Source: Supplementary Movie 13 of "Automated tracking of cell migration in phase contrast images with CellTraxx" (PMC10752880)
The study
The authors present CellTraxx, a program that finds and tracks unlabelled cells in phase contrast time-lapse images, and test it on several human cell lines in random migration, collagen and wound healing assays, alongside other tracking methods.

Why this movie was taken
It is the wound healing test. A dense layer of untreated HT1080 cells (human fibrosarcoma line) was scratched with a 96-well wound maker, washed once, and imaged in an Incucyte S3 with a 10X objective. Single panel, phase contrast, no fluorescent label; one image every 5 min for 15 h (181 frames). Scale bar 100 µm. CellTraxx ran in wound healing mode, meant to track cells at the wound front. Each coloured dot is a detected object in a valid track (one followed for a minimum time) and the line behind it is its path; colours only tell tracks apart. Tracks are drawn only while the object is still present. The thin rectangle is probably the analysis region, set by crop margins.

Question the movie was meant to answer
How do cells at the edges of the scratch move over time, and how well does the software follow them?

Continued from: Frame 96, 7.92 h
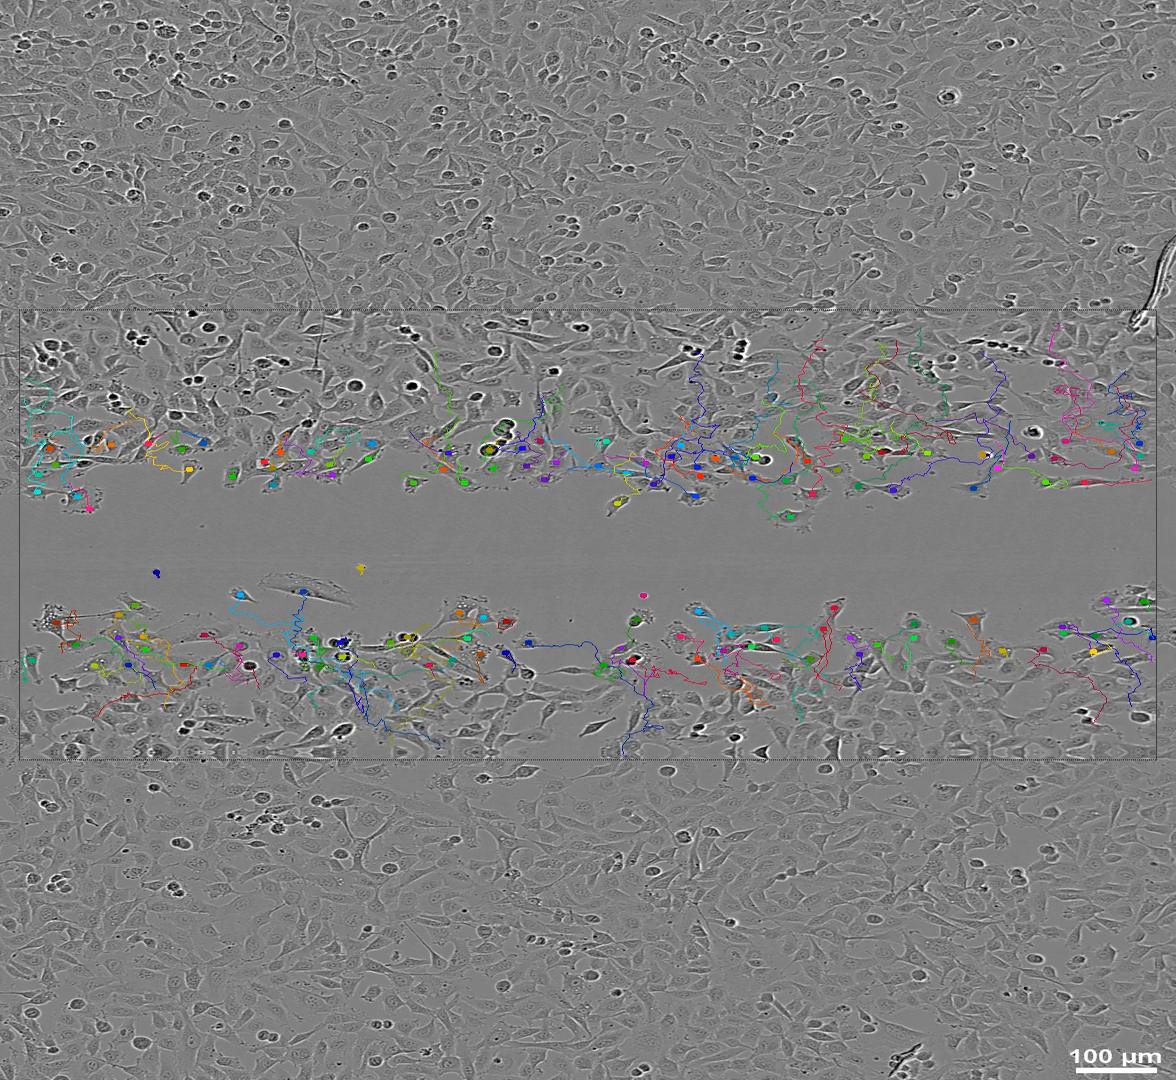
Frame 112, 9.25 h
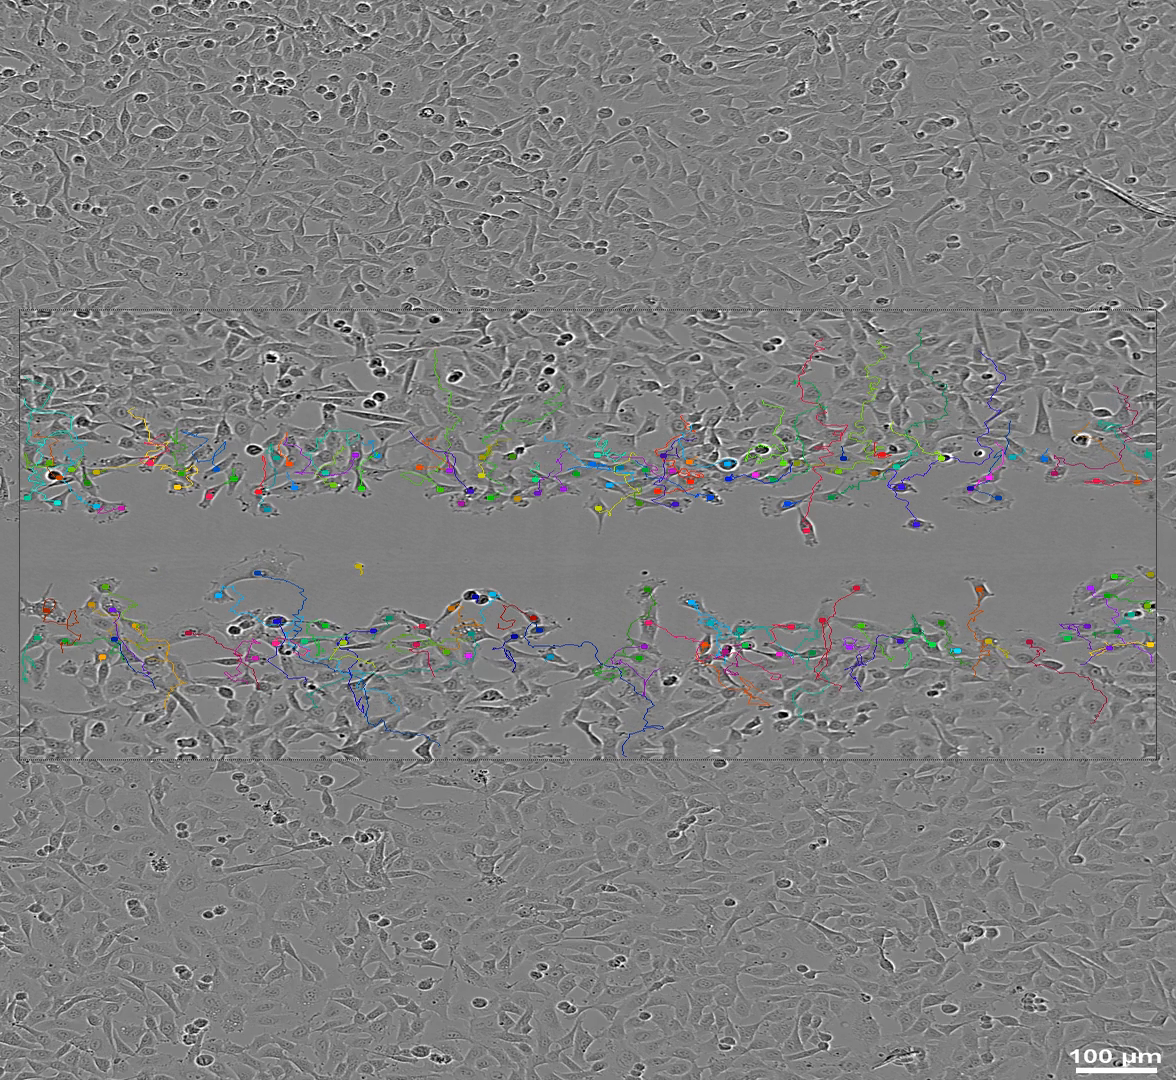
The two sheets keep closing the wound, partly through intermittent advances by a few leaders, and closure has slowed: the gap narrows from about 210 to 165 µm, near 17 µm/h per side. The upper front supplies two new leaders with different pacing. One moves roughly 50 µm gapward as a spindle by 8.58 h, overtakes the old scout's position as the scout falls back, then nearly stalls. Another gains about 60 µm more steadily over the whole interval. A lower-front spindle hardly gains until 8.58 h, then covers some 45 µm. Such bursts probably reflect alternating protrusion, adhesion turnover and rear release.

The fan-shaped cell's polarity proves less stable than I suggested: it curves about 55 µm sideways for some 35 µm of gapward progress, ending beside a neighbour.

Division continues. At the upper front, one of the two large round bodies is a doublet by 8.1 h and respreads by about 8.9 h, so it was a dividing cell. At the lower front, one cell rounds by about 8.58 h and is a doublet by 8.83 h; another rounds by 9.00 h and is a doublet by 9.25 h. Opposing leaders have not met, so contact between the sheets cannot explain the slowing.

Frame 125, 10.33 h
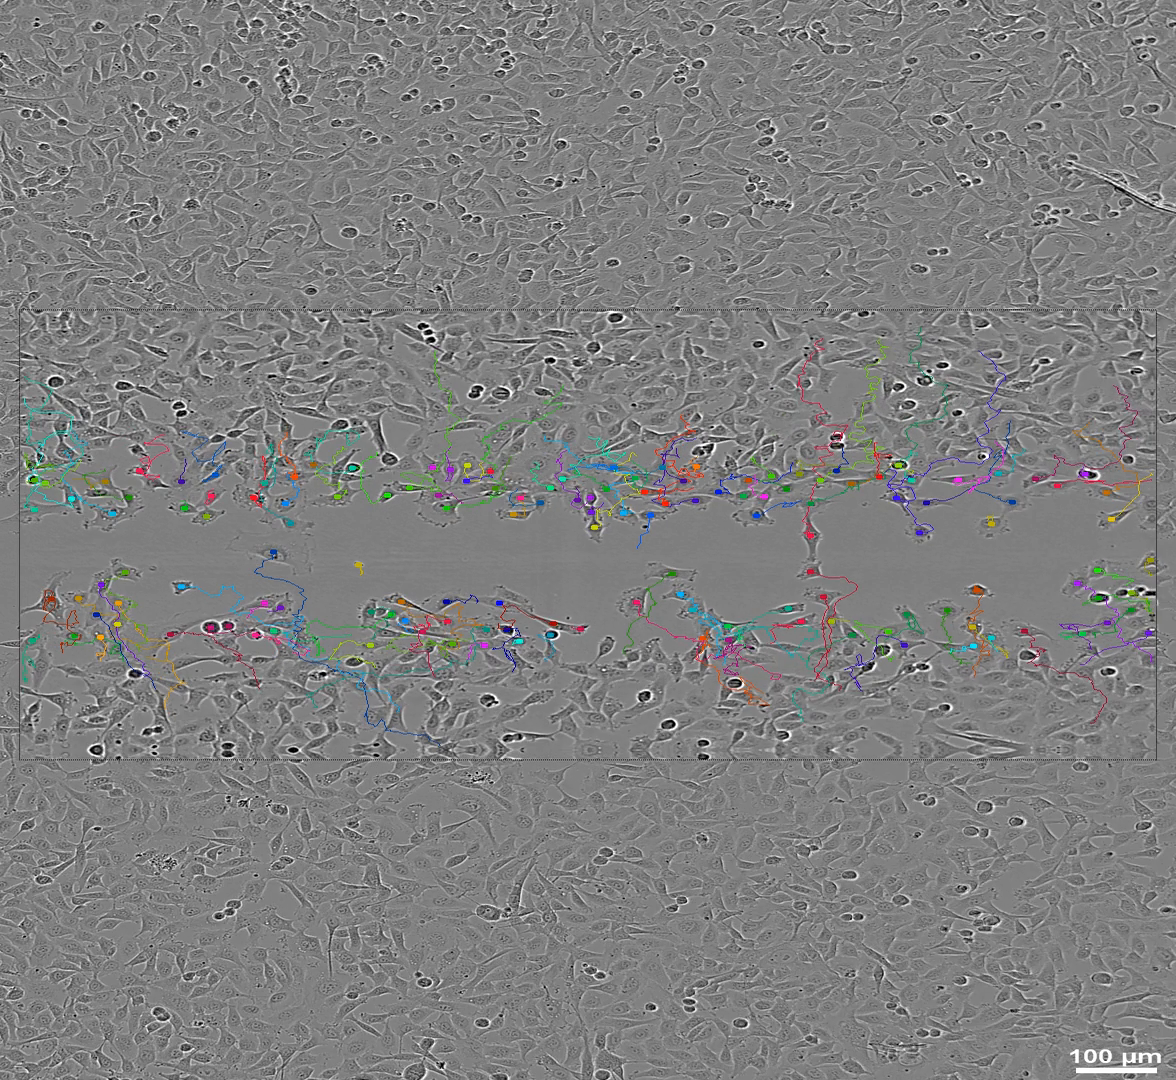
The opposing sheets appear to make their first contact by 10.33 h, through two leaders rather than along a common front. The upper spindle-shaped leader has barely moved since 9.25 h, but holds a thin process across the gap. A lower-front cell does most of the travelling, moving about 65 µm, mainly sideways, until it meets that process. A shared junction cannot be judged here, and a chance meeting is as plausible as attraction.

Elsewhere the gap narrows from about 165 to roughly 120 µm, near 20 µm/h per side, so closure is no slower than in the last interval. Single cells still make fast runs: near one end an upper cell moves about 95 µm, mostly gapward, in under an hour. The lower front loosens: the fan-shaped cell resumes gapward movement, some 40 µm, while its neighbour slides about 45 µm the other way along the border, and a bay opens in the sparse middle. Weak cohesion probably lets cells spend motility on dispersal.

Division continues: a lower-front doublet flattens by about 9.58 h, and another pair of round cells is present by 10.33 h. A small body drifting through the gap, tracked from about 9.75 h, is probably debris.

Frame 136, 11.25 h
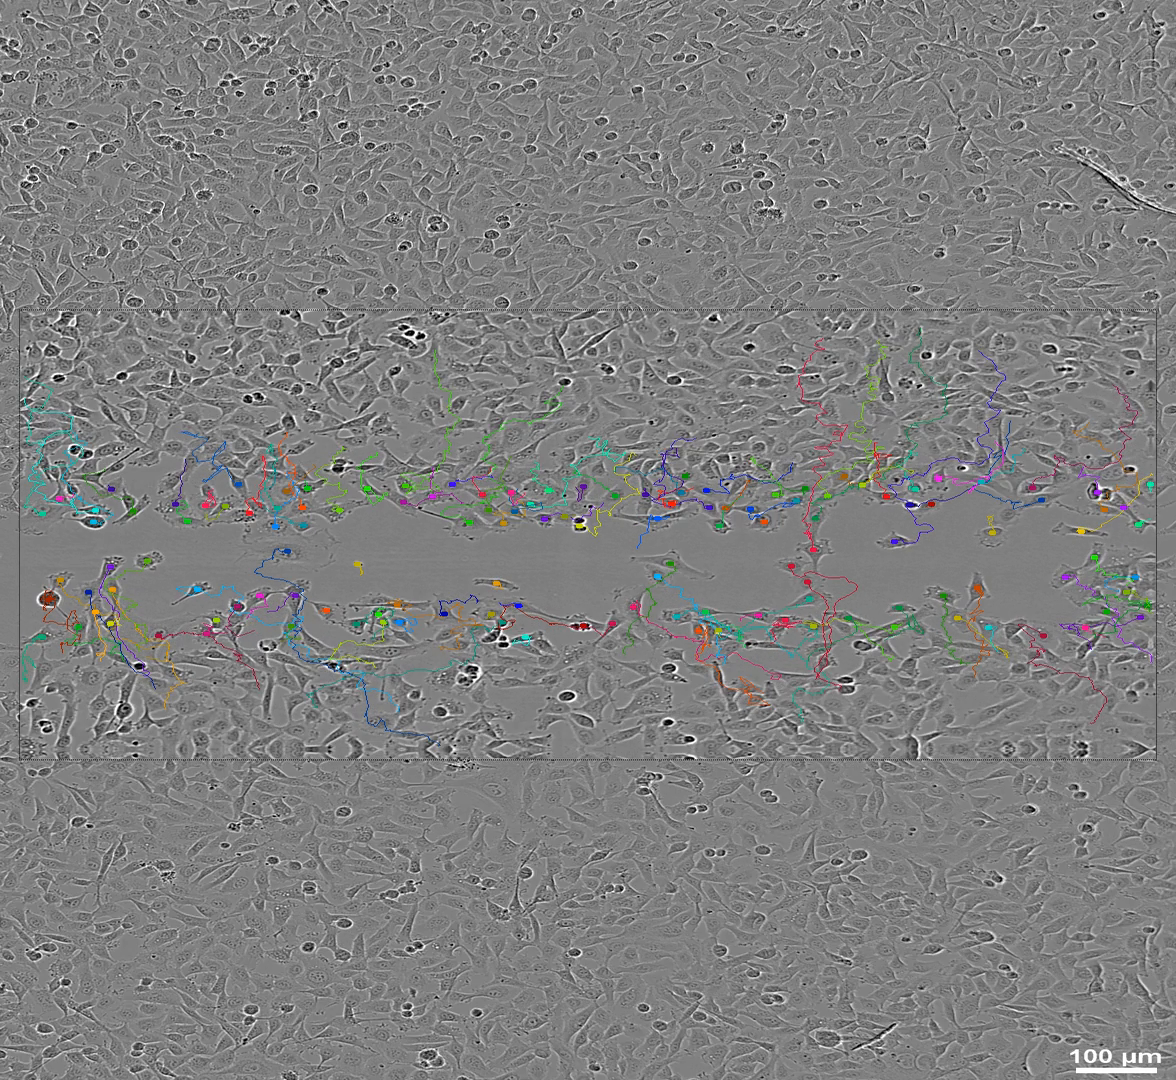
The first bridge between the sheets persists and gains cells, and a second forms, while the gap narrows from about 120 to roughly 90 µm, near 17 µm/h per side. At the first bridge the upper leader moves some 27 µm further across, its lower partner slips about 25 µm sideways, and a follower comes up and takes over the contact. Neither leader clearly recoils, so any contact inhibition of locomotion is weak here, though adhesion between them cannot be judged. By about 11 h the thin lamella of the fan-shaped lower cell appears to meet upper-front cells, one of which has come about 40 µm toward it. The fan then spreads along the wound rather than collapsing.

Leaders elsewhere keep detaching. At the lower front one cell travels about 30 µm and now stands alone, while another advances 15–20 µm early, then stalls. Two isolated upper cells become spindles and move mainly sideways, and a hole opens behind part of the upper front. Loose cohesion probably spreads cells out without filling the gap.

One upper leader rounds by about 10.67 h, draws back slightly toward its sheet and is a doublet by 11.25 h, so mitosis probably interrupts its advance. A lower-border cell also rounds by 11.25 h; its fate is unclear.

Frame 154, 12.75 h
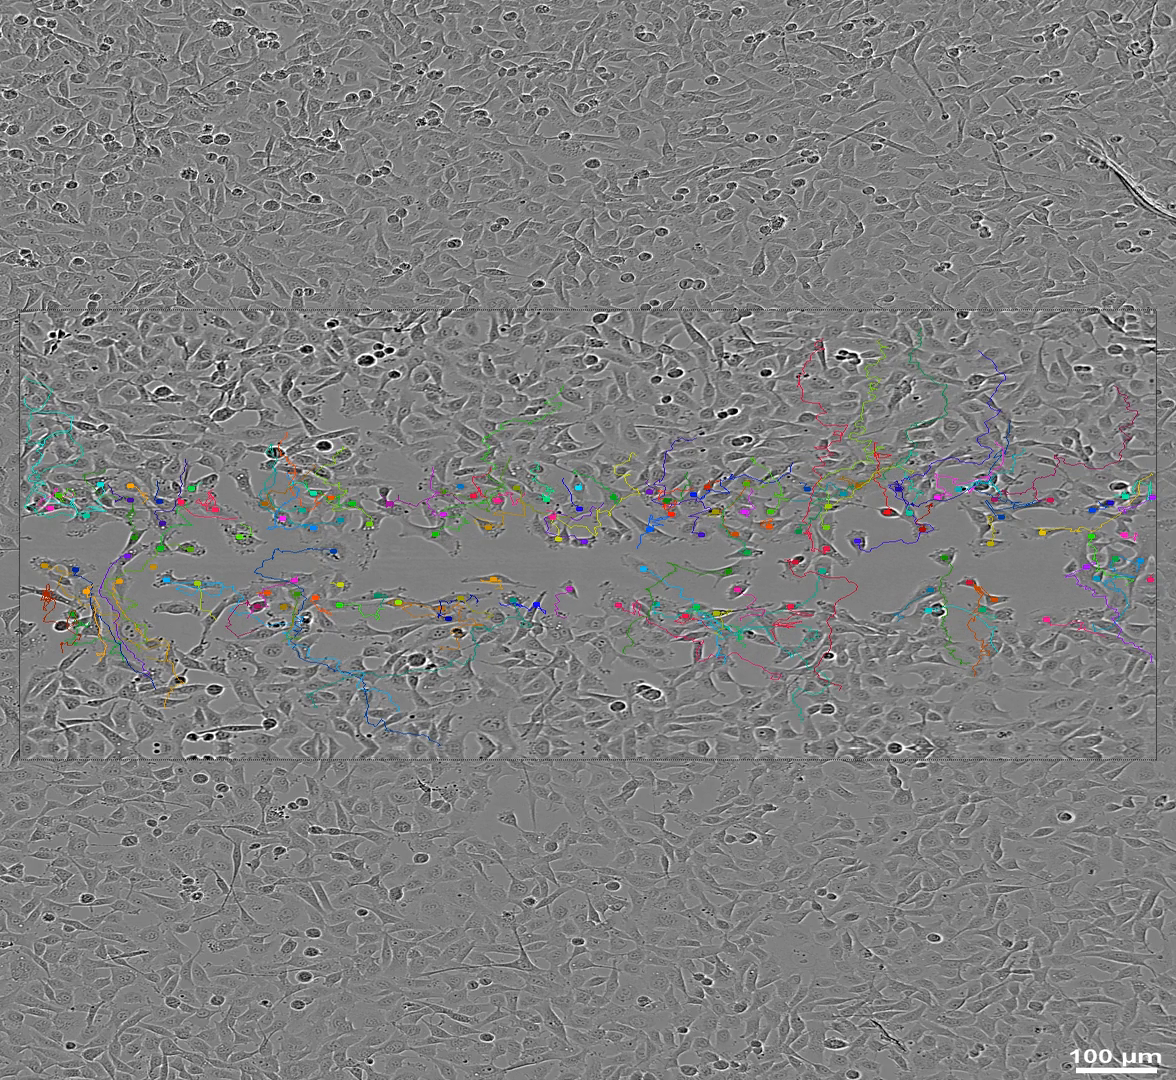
The sheets now join at both ends of the wound as well as at the earlier bridges, so closure proceeds by local bridging while the strip narrows overall from about 90 to roughly 50 µm. Near one end a lower-sheet leader gains only about 20 µm, but an upper cell facing it comes down about 45 µm and others follow; by 12.75 h they form a chain. No clear recoil follows, but adhesion cannot be judged. At the opposite end the sheets have also come together by about 12.5 h.

Motility still exceeds closure: an upper spindle travels about 50 µm mostly along the border, and a detached lower spindle moves about 70 µm sideways. Meanwhile a gap widens within and behind the upper front, dividing it into clusters. Weak cohesion probably lets front cells leave faster than followers replace them.

Division continues: an upper-front cell resembles a doublet at 12.00 h and looks spread by 12.25 h, while a cell just behind it rounds by about 12.0 h and is a doublet by 12.4 h.

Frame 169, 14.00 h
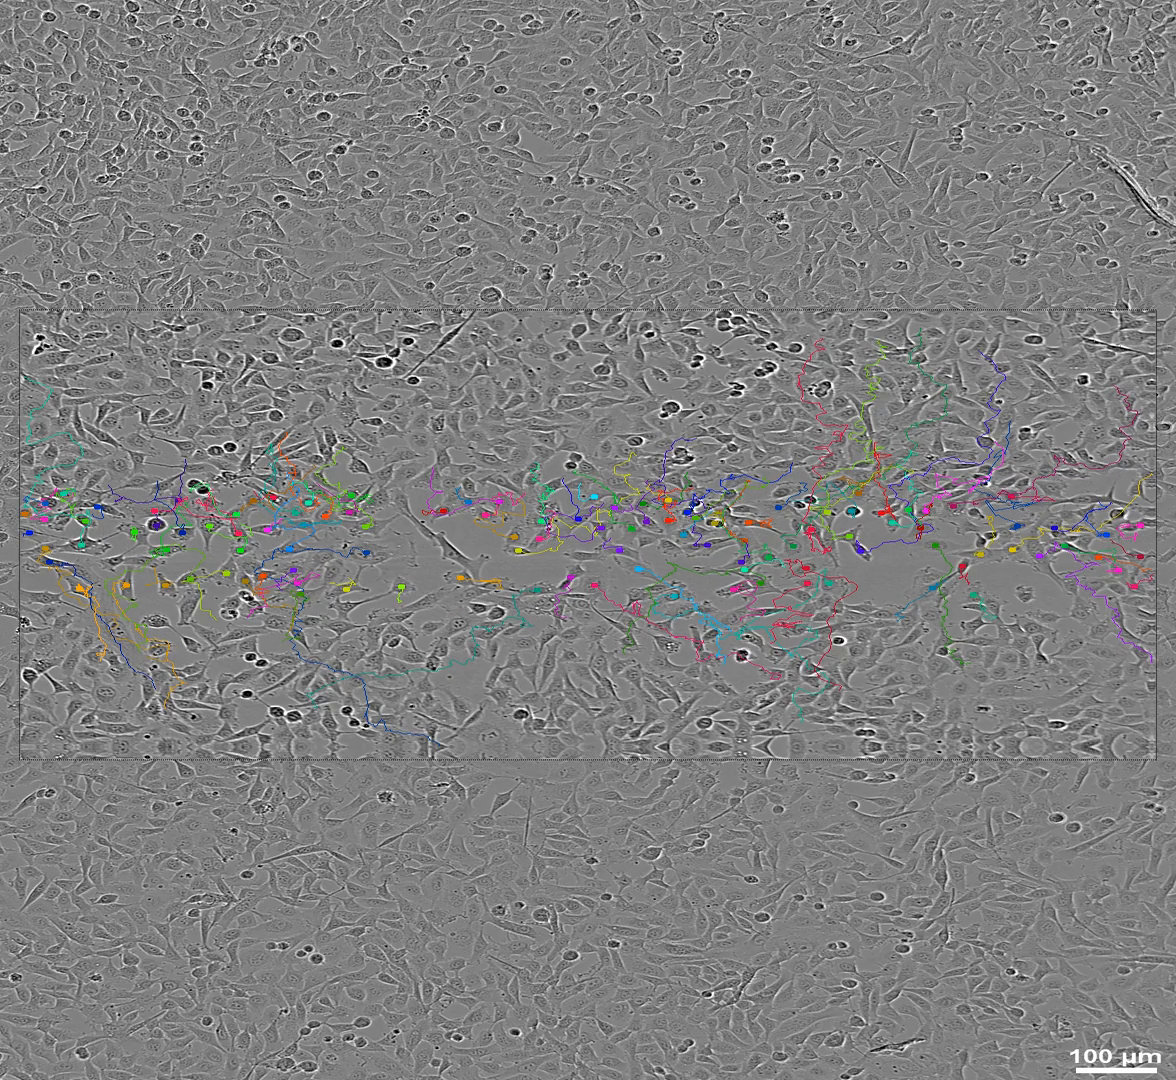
The sheets are now turning one wound strip into separate pockets, as more cells bridge it and its average clear width falls from about 50 to 25 µm, with the largest open pockets still 100–150 µm long. The clearest bridge builds from one upper-front cell. It points obliquely across the gap at 13.00 h and, with a follower lined up behind, becomes a spindle roughly 120 µm long by 13.58 h. By 14.00 h its tip appears to touch a lower-front cell that has slid some 40 µm along its own border. Persistent protrusion with slow rear release probably drives this stretching; its track ends by 14.00 h although the cell remains, so a lost track here does not mean a lost cell.

Elsewhere, cells from both borders crowd into the strip near the earliest bridge and meet. No clear recoil follows, though holes persist behind both fronts, so meeting does not restore a confluent layer. Cells near the lower border now gain almost no ground on average, while upper ones still gain about 15 µm. Round cells and doublets remain, consistent with continuing division, but some may be dying or loose.

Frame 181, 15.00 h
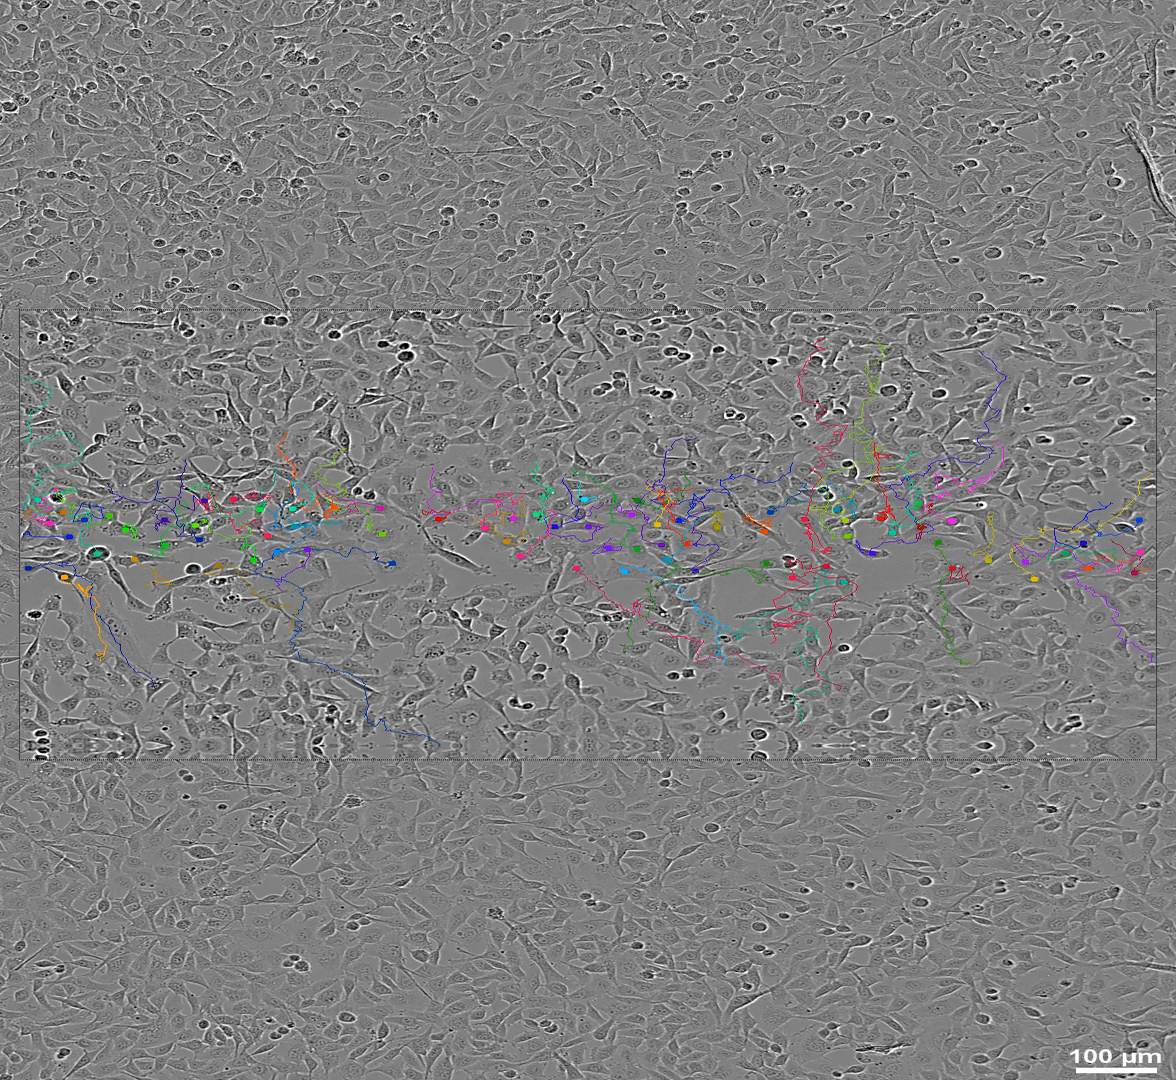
The sheets have nearly rejoined but remain an open network of cells with pockets between bridges: the average clear width is about 20 µm, but the largest pockets are still 80–100 µm across. One toward the far end shrinks by only about a third, and another opens beside the earliest bridge as a cell there moves away. The early pace of about 35 µm/h per side would have closed the wound in some 10 h. Incomplete closure at 15 h probably reflects sideways motility and dispersal, since holes persist behind both fronts.

The bridging spindle loses its hold on the lower cell by about 14.83 h and turns its front into a pocket, while a thin tail still runs back to the upper sheet. Bridges here can therefore be transit as much as lasting contact. The fan-shaped leader nearby travels roughly 40 µm, mostly along the strip.

Division continues: an upper-front cell round at 14.67 h is a doublet by 15.00 h, and tracked cells near one wound end and at the lower front are round by about 14.5 h, probably entering mitosis. Several lower-front tracks end while spread cells remain there, so the tracks underreport late migration.

